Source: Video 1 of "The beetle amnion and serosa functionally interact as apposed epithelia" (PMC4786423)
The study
Insect embryos develop with two thin extraembryonic epithelia, the amnion and the serosa, which later have to be removed from around the embryo. The authors use fluorescent transgenic lines, live imaging and RNAi to ask how the two tissues are arranged and what each one does in late development.

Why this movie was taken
It is part of the first characterisation of a new enhancer trap line, HC079, with no RNAi treatment. EGFP (white on black) reports where and when the trapped insertion drives expression; brightness reflects EGFP level. One embryo is shown in a single panel, in lateral aspect, anterior left and dorsal up. Each frame is a maximum intensity projection of a deconvolved z-stack (5 µm steps, 60 µm deep), taken every 10 min for 48 h at 30 °C on an inverted DeltaVision RT microscope. The printed clock gives minimum age in hours after egg lay (h AEL, from a four-hour egg collection), from 17.60 to 65.60. Scale bar 100 µm.

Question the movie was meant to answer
Where in the egg does this line express EGFP, when does signal become visible, and how do its brightness and distribution change as the embryo develops?

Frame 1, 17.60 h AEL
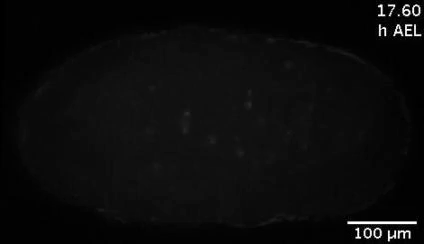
The subject is a *Tribolium* egg in which, at this age, the embryo should be a germband extending over the yolk. Two thin epithelia normally accompany it. The serosa lines the whole egg beneath the vitelline membrane and secretes a protective cuticle, while the amnion closes over the embryo's ventral side and encloses a fluid-filled cavity. In other work, the germband later retracts, the two membranes rupture and withdraw dorsally, and the embryo's flanks close over the back. Removing these covers requires the two tissues to coordinate.

In HC079, EGFP reports the activity of whichever enhancers act on the trapped insertion. Because EGFP must be made, must mature and is long-lived, its brightness will lag behind promoter activation and persist after transcription falls. The movie asks which cells use this enhancer, and when.

At present the line has no clearly detectable tissue expression: no germband, amnion or serosal cell pattern stands out from the dark egg. The weak rim is probably autofluorescence or scatter at the egg surface. The few dim specks in the interior are probably yolk globules: other *Tribolium* enhancer-trap lines carry weak EGFP in globules of variable size that drift through the outer yolk early on (PMC4117572). Autofluorescence or isolated early-expressing cells cannot be excluded here. The enhancer is therefore inactive in the tissues, or its EGFP is still too scarce to detect; darkness does not mean the tissues are absent.

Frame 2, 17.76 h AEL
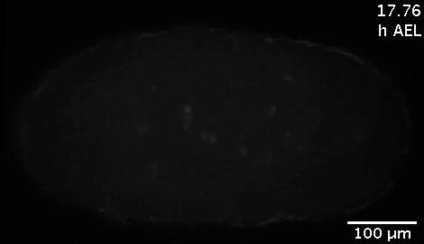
HC079 still shows no detectable enhancer-driven expression in embryo, amnion or serosa: no cell sheet or segmental pattern emerges, and the egg's overall brightness hardly changes. Ten minutes is short for EGFP to be made and to mature, so this adds little about when the enhancer turns on.

The egg's contents are not still, though. The dim interior specks rearrange separately: the elongated one near mid-egg barely moves, its posterior neighbour now looks like a doublet, and another has faded while a similar one appears about 35 µm farther posterior. Because the egg outline and some specks hold their place, drift of the whole egg does not explain this. Yolk globules probably are being stirred, or are rising into and sinking out of the imaged depth, as they do in related lines (PMC4117572). Motile cells remain possible, but ten-minute sampling cannot prove that any displaced speck is the same object, and the doublet is not evidence of division.

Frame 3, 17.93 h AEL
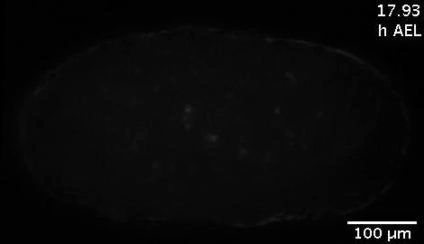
HC079 still drives no detectable EGFP in embryo, amnion or serosa. The whole egg is about 30% darker than ten minutes ago, in one step and in no particular tissue, so this is more likely a change in illumination or exposure than loss of reporter.

The interior specks mostly stay where they were. The elongated one near mid-egg and the one farther posterior and ventral hold position, and another in the posterior half shifts by only about 5 µm. The anterior half of the former doublet has dimmed into a faint tail on its partner, which further weakens any reading of it as a dividing cell, and a diffuse speck anterior to mid-egg has nearly gone. This fits yolk globules that turn or sink out of the imaged depth. The stirring must therefore be slight or intermittent, and some of the apparent rearrangement was probably flicker in faint signal.

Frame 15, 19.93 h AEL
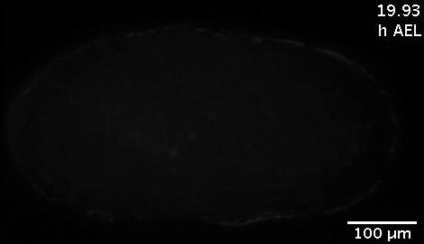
HC079 still drives no detectable EGFP in a tissue two hours on: no sheet, segment series or growing patch of cells emerges in embryo, amnion or serosa. The enhancer is either inactive in these tissues or producing too little EGFP to see, and the continued darkness now outlasts any short maturation delay.

The yolk probably keeps shifting beneath the unlabelled tissues. Most interior specks fade by about 18.9 h. One then stands out near mid-egg at 19.6 h and holds its place to 19.93 h, where a fainter one lies just posterior and dorsal to it. Such brief visits fit yolk globules, which in related lines stay near the surface for about 43 minutes on average before sinking back (PMC4117572). Cells with stable EGFP should persist unless they moved too, so these interior specks are unlikely to be early-expressing cells.

The egg outline also moves about 15–20 µm toward the anterior, mostly before 19 h, so some speck displacement and loss may come from the egg settling or rolling slightly rather than from internal flow.

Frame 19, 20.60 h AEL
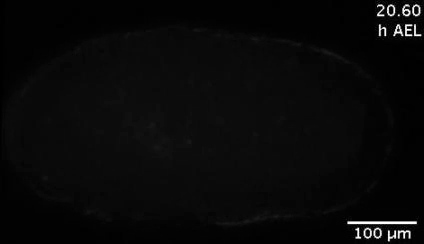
HC079 still drives no detectable EGFP pattern in any tissue: no sheet or segmental series appears in embryo, amnion or serosa. The interior is marginally brighter between 20.10 and 20.43 h but dark again by 20.60 h, too brief and general to mark enhancer activation.

Beneath the unlabelled tissues, yolk globules probably continue to shift in fits and starts. The two mid-egg specks of 19.93 h give way to others. A group of three anterior to mid-egg is present by 20.43 h and keeps its arrangement to 20.60 h within about 5 µm, although its members dim and become more diffuse. A speck in the posterior dorsal half appears at 20.10 h and is lost by 20.60 h.

One faint speck near the anterior ventral surface behaves differently. It stays near the same place, and its contrast roughly doubles between about 19.8 and 20.4 h, while the rest of the egg gains nothing lasting. That is what a surface cell beginning to accumulate EGFP would do. It is still a single dim point, so a globule held near the surface cannot be excluded.

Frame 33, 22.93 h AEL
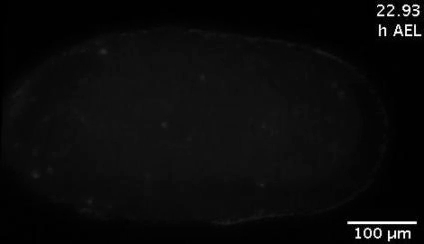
HC079 is probably starting to accumulate EGFP in scattered cells near the anterior surface, although no sheet is recognisable yet. One speck near the anterior dorsal surface is barely detectable at 21.1 h, stays within several µm and brightens several-fold by 22.93 h. The anterior ventral speck nearly triples in contrast from 20.4 h and drifts about 14 µm toward the anterior pole, roughly half of which matches movement of the egg outline; a fainter neighbour joins it by 22.60 h. Steady gain in place is expected of cells whose long-lived reporter is building up, and it separates these points from the yolk globules, which flicker.

The group anterior to mid-egg breaks up by about 21.8 h, as expected of shifting yolk. Specks near mid-egg and in the posterior ventral half can be followed from 22.10 h, but do not brighten steadily and may be globules. A handful of points cannot yet tell amnion from serosa.

The interior and anterior pole are slightly brighter at 22.93 h, but need to stay so to mean anything.

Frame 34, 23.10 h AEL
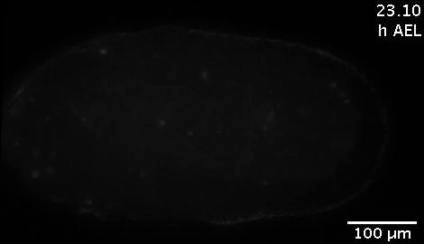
HC079 still shows no sheet-like pattern in embryo, amnion or serosa, but its few anterior surface points keep gaining signal, so they are probably the first expressing cells. The anterior dorsal and anterior ventral specks hold their places and stay bright. Another, farther back along the ventral side, has risen from near background at about 22.4 h to about four times that contrast. The slight brightening of the interior and anterior pole at 22.93 h has not lasted: the egg is darker again, so that rise was general flicker. The points outlast it, as real EGFP should.

The interior behaves differently. Two specks near mid-egg shift by only about 4 µm and a fainter one just posterior to them moves about 8 µm dorsally and becomes clearer. The posterior ventral speck dims, and a diffuse, elongated signal appears beside another in the posterior half. Such small, uncoordinated shifts fit yolk globules jostled beneath the epithelia, some changing depth.

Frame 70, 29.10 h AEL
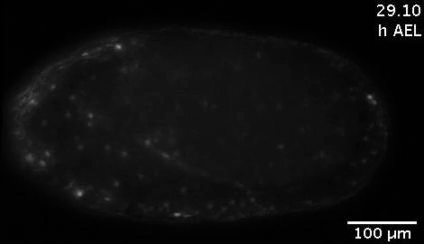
HC079's enhancer is now active in a thin tissue around the embryo, with the anterior end leading. By 26.10 h, flattened streaks line the anterior dorsal surface, and they brighten and spread through 29.10 h. The anterior dorsal and anterior ventral points persist and brighten as part of this growing field, and more dots accumulate over the head region and along the ventral side. A second, separate patch arises at the posterior pole: its dorsal dots are distinct by about 27 h and brighten several-fold by 29.10 h, before label joins the two ends. A faint beaded line, distinct only at 29.10 h, runs from anterior of mid-egg obliquely toward the posterior ventral surface, between the darker embryo and the slightly brighter yolk.

Unlike the earlier flicker, this signal lasts and builds over hours. The line's position suggests the embryo's margin, where the amnion joins it, and HC079 is described elsewhere as an amnion line (PMC11274815), so amnion is the likeliest tissue. The dots could be cells, or their bright nuclei. Posterior interior specks still come and go, including a large diffuse one at 26.10 h, as yolk globules would.

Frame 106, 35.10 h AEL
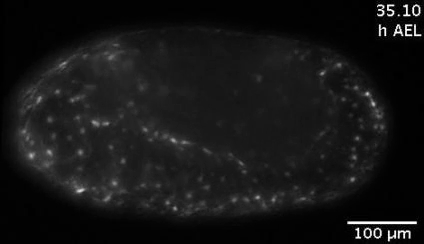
HC079's enhancer is now active over most of the embryo's visible surface, in what is almost certainly the amnion. EGFP builds steadily from 29.10 h, and the anterior and ventral field meets the patch that had started separately at the posterior pole, where dots multiply around the tail. Many dots hold their relative positions for hours, often 30–45 µm apart, as one bright spot per large, flat cell would. Embryonic ectoderm should be more tightly packed.

The yolk's dorsal side stays mostly dark where the serosa should cover it; the wild-type amnion does not cover the yolk before dorsal closure (PMC11274815). The beaded line where the embryo's flank meets the yolk brightens, probably because the amnion's edge is folded or seen edge-on there. Its middle shifts about 30 µm dorsally while the egg outline barely moves. The flank is probably thickening as the germband retracts, which in this species lies between full extension near 20 h and completion near 42 h (PMC4117572), although the tail's own path cannot be followed in this label.

Large diffuse bodies, probably yolk globules, drift through the yolk and fade, independently of this sheet. The membranes show no rupture or withdrawal yet.

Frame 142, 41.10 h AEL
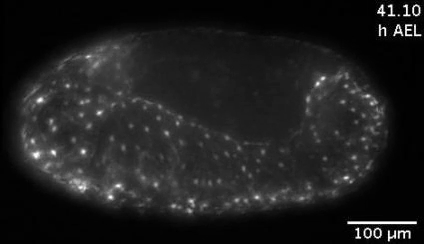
HC079's enhancer stays active in the amnion, while the embryo's margin advances over the yolk. EGFP brightens further, and dots now fill the flank right up to its edge, one per cell as before, probably marking nuclei. Several over the head keep their spacing for all six hours, shifting only about 5 µm, so that part of the sheet is neither rupturing nor being pulled away.

The amniotic edge becomes a nearly continuous line between 36 and 38 h, including along the posterior yolk boundary. Its middle moves about 35 µm dorsally, fairly gradually, and from about 37 h the posterior margin moves some 25 µm anteriorly. The germband normally shortens and thickens during retraction, complete at about 42 h in this species (PMC4117572), so the flanks are probably deepening and carrying the amnion's attachment dorsally. The anterior shift of the posterior margin does not fit retraction of the tail alone, and growth or repositioning of the abdomen may contribute. Faint curved outlines within the ventral flank may be limbs.

The dorsal yolk remains dark, arguing further against serosal expression. A diffuse patch behind the head strengthens, with a sharp posterior limit; it may be out-of-focus amnion, but yolk material is not excluded.

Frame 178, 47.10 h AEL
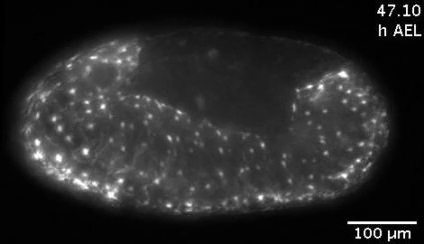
HC079's amnion keeps accumulating EGFP while remaining intact, and the advance of its margin slows. Over the head, dots again hold their spacing to within about 10 µm for six hours, so this part of the sheet is neither tearing nor contracting. The cells beneath the head become a distinct region: their nuclei look about twice as large in area and more than twice as bright as those over the flank, and the haze between them brightens. Another HC079 embryo from the same study shows bright, round cells in this anterior-ventral cap, with slender dorsoventrally stretched cells on the flank, so regional specialisation is likelier than mere build-up of long-lived EGFP.

The diffuse patch behind the head resolves into separate dots from about 42 h, keeping its sharp posterior edge against the yolk. It is therefore probably labelled amnion, and yolk material is now unlikely.

The mid-flank margin moves only about 10 µm dorsally, mostly toward the posterior, while the posterior margin moves about 15–20 µm anteriorly and its dorsal corner brightens, perhaps where the sheet is folded or thickened. Fine curved lines over the head and ventral flank are clearest near 45–46 h; they may be wrinkles over growing appendages, or the first expression in the limbs beneath. The dorsal yolk stays dark, still without evidence of serosal expression or membrane withdrawal.

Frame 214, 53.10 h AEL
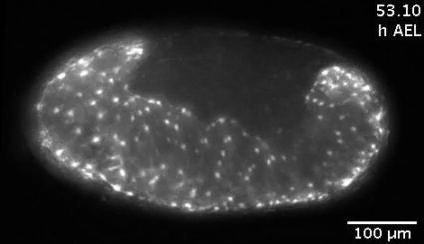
HC079's amnion stays in place for nearly six hours and then pulls in abruptly at the front, so its rupture is probably starting. Through 52.10 h, dots over the head mostly keep their spacing. By 53.10 h they have shifted together, about 10 µm posteriorly and 10–15 µm dorsally. The labelled front has pulled back most under the head, nearly 30 µm, against roughly 15 µm at the pole and 10 µm dorsally, while the posterior pole stays put. The streaky anterior dorsal and ventral borders become smoother and thinner, so slack amnion has probably been drawn taut.

The pull is centred on the cap of bright, large cells beneath the head. In another HC079 embryo from the same study, a similar pull-in coincides with a small hole opening in that cap, about half an hour before the tissue sweeps back. No gap is visible here and labelled cells still cover the side of the head, but a hole nearer the ventral midline could be hidden. Muscle twitching is unlikely at this age, since it normally starts near 60 h (PMC4117572); loss of fluid could contribute.

Curved signals at the leg bases now show through the amnion, so some limb expression may already have begun. The posterior margin reverses by about 15 µm and rounds up with crowded dots, and the mid-flank margin forms a larger hump, probably from uneven tension. The yolk's dorsal side stays dark.

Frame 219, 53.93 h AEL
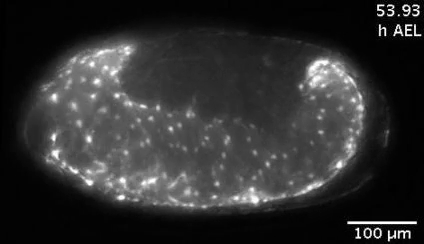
The opening in the embryo's covering now reaches the anterior pole. Until 53.76 h HC079's labelled cells still ring the head. By 53.93 h that ring is interrupted, and a dim, rounded front bulges out between the remaining dorsal and ventral labelled cells. This is best read as unlabelled head tissue emerging through a ruptured amnion. In related work rupture begins under the head (PMC3828757), so the hole probably started more ventrally, out of view, and has spread to the pole. Cells still cover the side of the head, so the visible opening is small, and a shift or loss of the cells nearest the pole is not excluded. The serosa may still be closed: in fast recordings of separate embryos from this study, amniotic cells under the head moved apart several minutes before serosal cells did.

The posterior end pulls in about 25 µm by 53.26 h, just after the front had done so, and about 10 µm more since, leaving faint lines that are probably the egg coverings and a gap that is probably fluid-filled. Meanwhile the labelled anterior end edges forward about 8 µm, so the earlier pull-in was partly reversible. Tension has probably spread along the whole sheet.

The posterior margin bunches brightly, briefly extends over the yolk, then rounds up again, suggesting contraction of the amnion rather than new EGFP. The mid-flank hump also flattens.

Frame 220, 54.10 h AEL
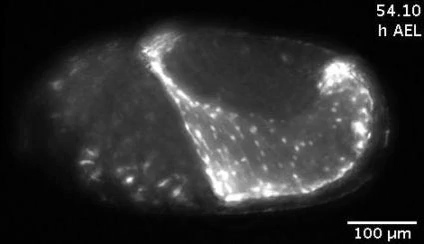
HC079's amnion has ruptured and is withdrawing rapidly. Its ventral edge has swept roughly 240 µm posteriorly in ten minutes, while the dorsal part, about 150 µm back, is gathered into a bright bundle beside the yolk. The uncovered head and anterior trunk are mostly dark, so the dots over them belonged to a removable membrane, not the embryo's skin.

Such speed requires stored tension or active contraction, not growth. The leading edge is straight, and nearby dots and streaks align along it, as expected of stretched cells. The edge is probably a fold rather than a torn rim, because these membranes turn inside out as they peel back (PMC9574626). In other work the serosa contracts strongly and stretches the adjoining amnion (PMC3828757), so the unlabelled serosa probably powers much of this sweep now that both layers are open, although the amnion may also contract. Brightening at the edge probably reflects crowding and folding, since new EGFP could hardly build up so fast.

The posterior flank remains covered, and the posterior end moves back about 15 µm. The curved signals seen through the amnion remain at the exposed ventral appendages, so at least part of them is probably embryonic limb expression, though membrane remnants are possible.

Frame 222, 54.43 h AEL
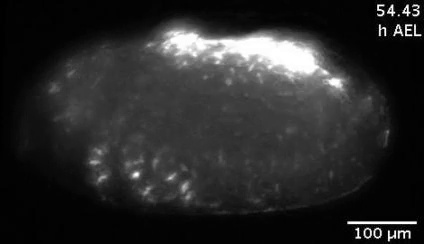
HC079's amnion clears the embryo's visible side within twenty minutes and comes to lie over the back. Its ventral edge first sweeps about 140 µm farther posteriorly by 54.26 h, leaving only a narrow band beside the yolk and a cap over the posterior end, probably the transient ventral sac described midway through normal withdrawal (PMC11274815). By 54.43 h that cap has also come free, and the tissue forms a band roughly 270 µm long over the back. Its brightness, saturated in places, most likely reflects folding and stacking of cells, not renewed expression.

This band is not simply discarded tissue. In other work the amnion stays attached to the epidermis and serves as the yolk's provisional cover until the flanks meet (PMC3828757). The yolk no longer stands apart from the flank here, so the flanks have probably been drawn up around it, though complete dorsal closure is not shown. The unlabelled serosa may be pulling, but its contribution cannot be seen. The abdomen spreads back into the posterior gap, as expected if the taut amnion had been squeezing it.

The ventral appendage signals remain, shifting together by only about 10 µm, so they probably belong to the limbs and not membrane remnants.

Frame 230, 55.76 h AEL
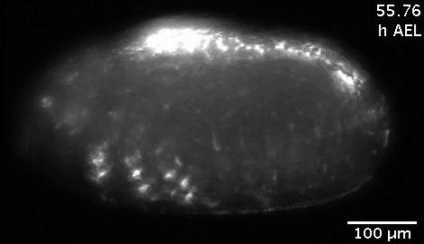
HC079's withdrawn amnion keeps condensing on the back, but far more slowly than its ten-minute sweep, so the band at 54.43 h was not its endpoint. Over 80 minutes the saturated part shortens from roughly 220 to 100 µm and gathers over the anterior back, its front edge creeping about 25–35 µm forward. Behind it the tissue thins progressively into a narrow, beaded strip that reaches the posterior dorsal end.

The unlabelled serosa probably keeps compacting and drawing amnion with it. In other work the wild-type serosa folds into a dorsal organ at the centre of the back, while the amnion converges toward the midline and covers the yolk until the flanks meet (PMC3828757). A central serosa does not by itself explain the forward creep, so movement of the embryo's body may already contribute. The beads are probably crowded amniotic cells along that narrowing midline, although sinking or rolling out of the imaged depth could also thin the signal.

The limb signals keep their arrangement, supporting embryonic expression. Faint, regularly spaced streaks on the flank may be segmental. A head spot drifts about 25 µm ventrally and anteriorly, probably as the freed head moves.

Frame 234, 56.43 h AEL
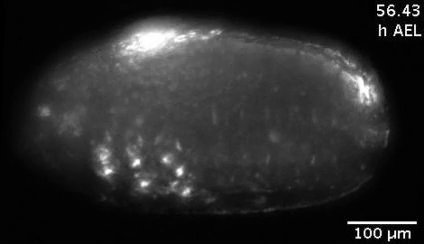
HC079's amnion separates into two concentrations as the back narrows between them. Over 40 minutes the saturated anterior mass shrinks from about 100 to 70 µm and shifts its front edge roughly 25 µm forward. The posterior dorsal patch moves about 25–30 µm toward the posterior pole and brightens into streaks. The beaded strip between them thins progressively to a faint line by 56.43 h. Two concentrations moving apart do not fit a single contracting centre alone; they fit a dorsum that narrows and lengthens, as it does in other work when the embryo flexes ventrally during closure (PMC3828757). Serosal compaction may still shrink the anterior mass.

Meanwhile the flank advances steadily: a segmental streak rises about 35 µm dorsally, while the limb signals rise only about 5–20 µm. Flanks closing over the back would carry the seam of amniotic cells out of view or inward like this. The embryo rolling slightly inside the egg would give a similar pattern and hide the strip without its loss, although the head spot moves about 15 µm ventrally, so the whole embryo is not rolling rigidly. Neither completed closure nor amniotic cell death is shown.

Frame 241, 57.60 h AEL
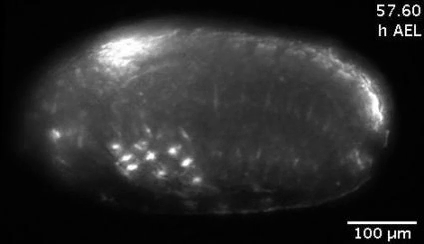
The freed embryo is probably curling ventrally at both ends, carrying what remains of HC079's amnion with it. From about 56.76 h the head spot moves roughly 30 µm ventrally and 15–20 µm posteriorly, while the front limb signals slide about 35 µm posteriorly and the hind ones only 10–15 µm, so the limbs crowd together. At the other end, a posterior ventral signal shifts ventrally and anteriorly. These opposed movements do not fit rigid rolling, although some rolling or twisting may contribute. They match the ventral flexure that accompanies dorsal closure in this species, when the whole dorsum narrows and lengthens (PMC3828757).

On the back, the two amniotic concentrations move about 55–60 µm farther apart: the anterior mass goes forward and the posterior patch lengthens around the tail. Bending of the body could carry both passively. The anterior mass also becomes broader and streakier, with faint arcs trailing behind it, so its condensation has paused or it is now seen more from the side. The head spot itself brightens markedly.

The mid-flank streak rises about 25 µm, consistent with continued dorsal closure.

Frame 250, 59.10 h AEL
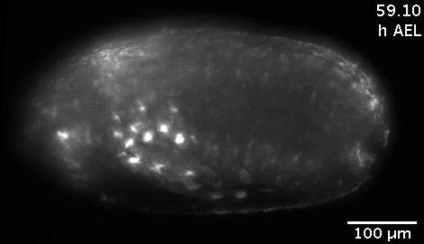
HC079's amniotic remnants are fading from the back, probably as closing flanks carry them inward while the embryo also turns on its axis. The anterior mass loses its saturated core from about 58.1 h, leaving thin streaks and a diffuse ventral haze. The posterior patch dims later, mostly between 58.6 and 59.10 h, breaking into separate dots. The limb signals stay bright, so bleaching or lower exposure alone cannot explain this. In other work, withdrawn membranes sink into the yolk and undergo apoptosis (PMC9574626); cell death itself is not resolved here.

The dorsal limb signals rise by about 20–35 µm, the most ventral only about 10 µm, and further signals become clear along the ventral side. A mid-flank streak also rises about 35 µm. Rolling of the trunk explains this well and would carry dorsal amnion out of view, so dorsal closure probably accounts for only part of the streak's rise. The head spot moves only about 10 µm posteriorly, so the trunk probably twists relative to the head.

Between 58.93 and 59.10 h the tail end jumps about 15 µm dorsally and posteriorly within one interval, after resting almost still, and the leg tips shift too while the head hardly moves. Such a sudden, local movement may be an early muscle twitch, normally first seen near 60 h (PMC4117572), or a posture slipping to a new position; part of the posterior patch's dimming may be this displacement.

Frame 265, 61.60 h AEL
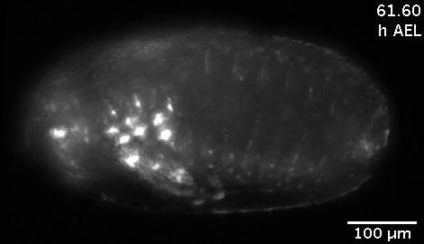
HC079's visible label shifts from the removed amnion to the embryo itself, as the limb cells gain EGFP while the amniotic remnants fade. The anterior dorsal streaks and their ventral haze thin steadily. The posterior patch becomes diffuse as it moves inward from the egg surface, then is barely visible by about 60.8 h. Meanwhile the limb signals enlarge and brighten, so bleaching cannot explain the loss. The amnion is probably sinking into the yolk and degenerating beneath the closing back, though loss from the imaged depth remains possible.

Three elongated spots above the limb cluster may repeat once per thoracic segment, and small dots recur along the ventral abdomen with faint streaks on the flank. This favours patterned embryonic expression, perhaps in muscle attachments or sensory organs; identity is unresolved. Not all of it need come from the trapped enhancer. In the related lines examined, the inserted 3xP3 marker lights the eyes and ventral nerve cord after dorsal closure (PMC4117572), so the head spot and some ventral dots could be this marker.

The earlier rolling has largely slowed. The rear ventral signals move about 25–30 µm anteriorly, mostly before 59.6 h, and the rear limb spots follow more gradually by 10–20 µm, probably as legs and trunk reposition. The head spot edges only about 7 µm forward.

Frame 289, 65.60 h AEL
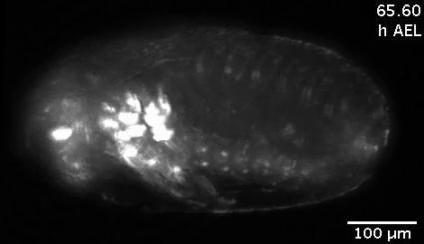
HC079's late label keeps building in cells of the embryo, mainly at the leg bases, thoracic flank and head. The limb clusters keep their arrangement and brighten gradually, approaching the display limit, and the head spot also enlarges. Signals farther out along the legs weaken slightly and the abdomen stays level, so a general exposure increase cannot explain this.

Superimposed on that slow rise are brief jumps. The clusters spread or stretch at 62.76, 63.76, 64.26, 64.76–64.93 and most strongly at 65.60 h, when neighbouring spots merge and the saturated area grows by about half within ten minutes. At 65.43 h they are still separate, and after the earlier jumps they return to their previous shape. This is too fast and reversible for EGFP synthesis. Muscle twitching during the z-stack, expected from about 60 h (PMC4117572), would smear one spot into several positions, so the swollen final appearance is probably movement rather than a surge of expression.

Small dots repeat about every 30 µm along the ventral abdomen, with short dorsal streaks about 40 µm apart, strengthening the case for segmental expression. Muscle attachments or sensory organs remain guesses, and the transposon's 3xP3 marker, active in eyes and nerve cord in related lines, could contribute to the head spot and ventral dots.

The last diffuse dorsal signal fades, and no amniotic mass reappears, consistent with internalisation and degeneration, neither seen directly.

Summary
HC079 reports enhancer activity in the amnion, the thin epithelium covering the embryo, and later in restricted embryonic cells. Weak, flickering early specks are probably yolk globules. A few anterior surface points brighten steadily in place from about 20–22 h AEL and are probably the first expressing cells. By 26.10 h an anterior sheet is lit, a separate posterior-pole patch appears near 27 h, and by 35.10 h labelled cells cover most of the embryo's visible surface while the dorsal yolk stays dark. EGFP accumulates steadily to about 53 h as the flank margin shifts dorsally, probably with germband thickening, and cells beneath the head become especially bright and large.

The front of the sheet pulls in at 53.10 h, most strongly under the head, and rupture is probably starting there. An opening reaches the anterior pole at 53.93 h, and by 54.10 h the amnion's edge has swept roughly 240 µm posteriorly. By 54.43 h it lies folded on the back, probably pulled partly by the unlabelled serosa. It condenses, separates into two concentrations as the embryo curls ventrally, and is barely visible after about 61 h, probably internalised beneath the closing flanks. Leg-base, thoracic and head cells brighten gradually from about 59 h; brief swellings after 62 h, largest in the last frame, are probably twitching.

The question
The movie answers most of it: timing and distribution are clear, and the amniotic identity agrees with later work naming HC079 an amnion line (PMC11274815). First signal is at about 20–22 h in scattered anterior cells; a sheet is recognisable by 26.10 h, anterior first, with an independent posterior start. At 47.10 h label covers head, flank and posterior end but stops at the yolk, as the wild-type amnion does before dorsal closure. Withdrawal at 54.10–54.43 h shows that most label lay in a removable membrane. Brightness rises to about 53 h, peaks locally by folding of the tissue, then fades dorsally. Leg-base signals, already visible through the amnion near 52 h, remain at 65.60 h with head and segmental signals. A serosal marker in the same embryo would show the second layer directly.

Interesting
1. The front pulls in most strongly under the head, where the brightest, largest amniotic cells lie, and the posterior end follows about ten minutes later, before the opening is visible at the pole. A specialised anterior-ventral region may start the rupture and transmit tension along the sheet. Another HC079 embryo in this study opens in this region; causation is a guess, moderate confidence. Test: laser-ablate these cells, or flank cells as control, before 53 h and measure rupture time and recoil, filming ventrally.

2. After withdrawal the amnion separates into a compact anterior mass and a posterior patch, joined briefly by a thinning strip. Ventral flexure, which lengthens and narrows the back (PMC3828757), could carry them apart, while serosal contraction compacts the tissue. The separation is clear, its cause is not. Test: label serosa and amnion separately, image dorsally, and ablate the serosa locally.

3. Leg-base and thoracic cells brighten gradually while the amniotic label fades, so the trapped enhancer probably serves a second role in embryonic tissue, perhaps muscle attachments or sensory organs. The inserted 3xP3 marker may supply some head and ventral signal. Embryonic expression is likely, cell type is a guess. Test: map the insertion, stain transcripts of the neighbouring gene, and co-stain for muscle, tendon and neural markers.

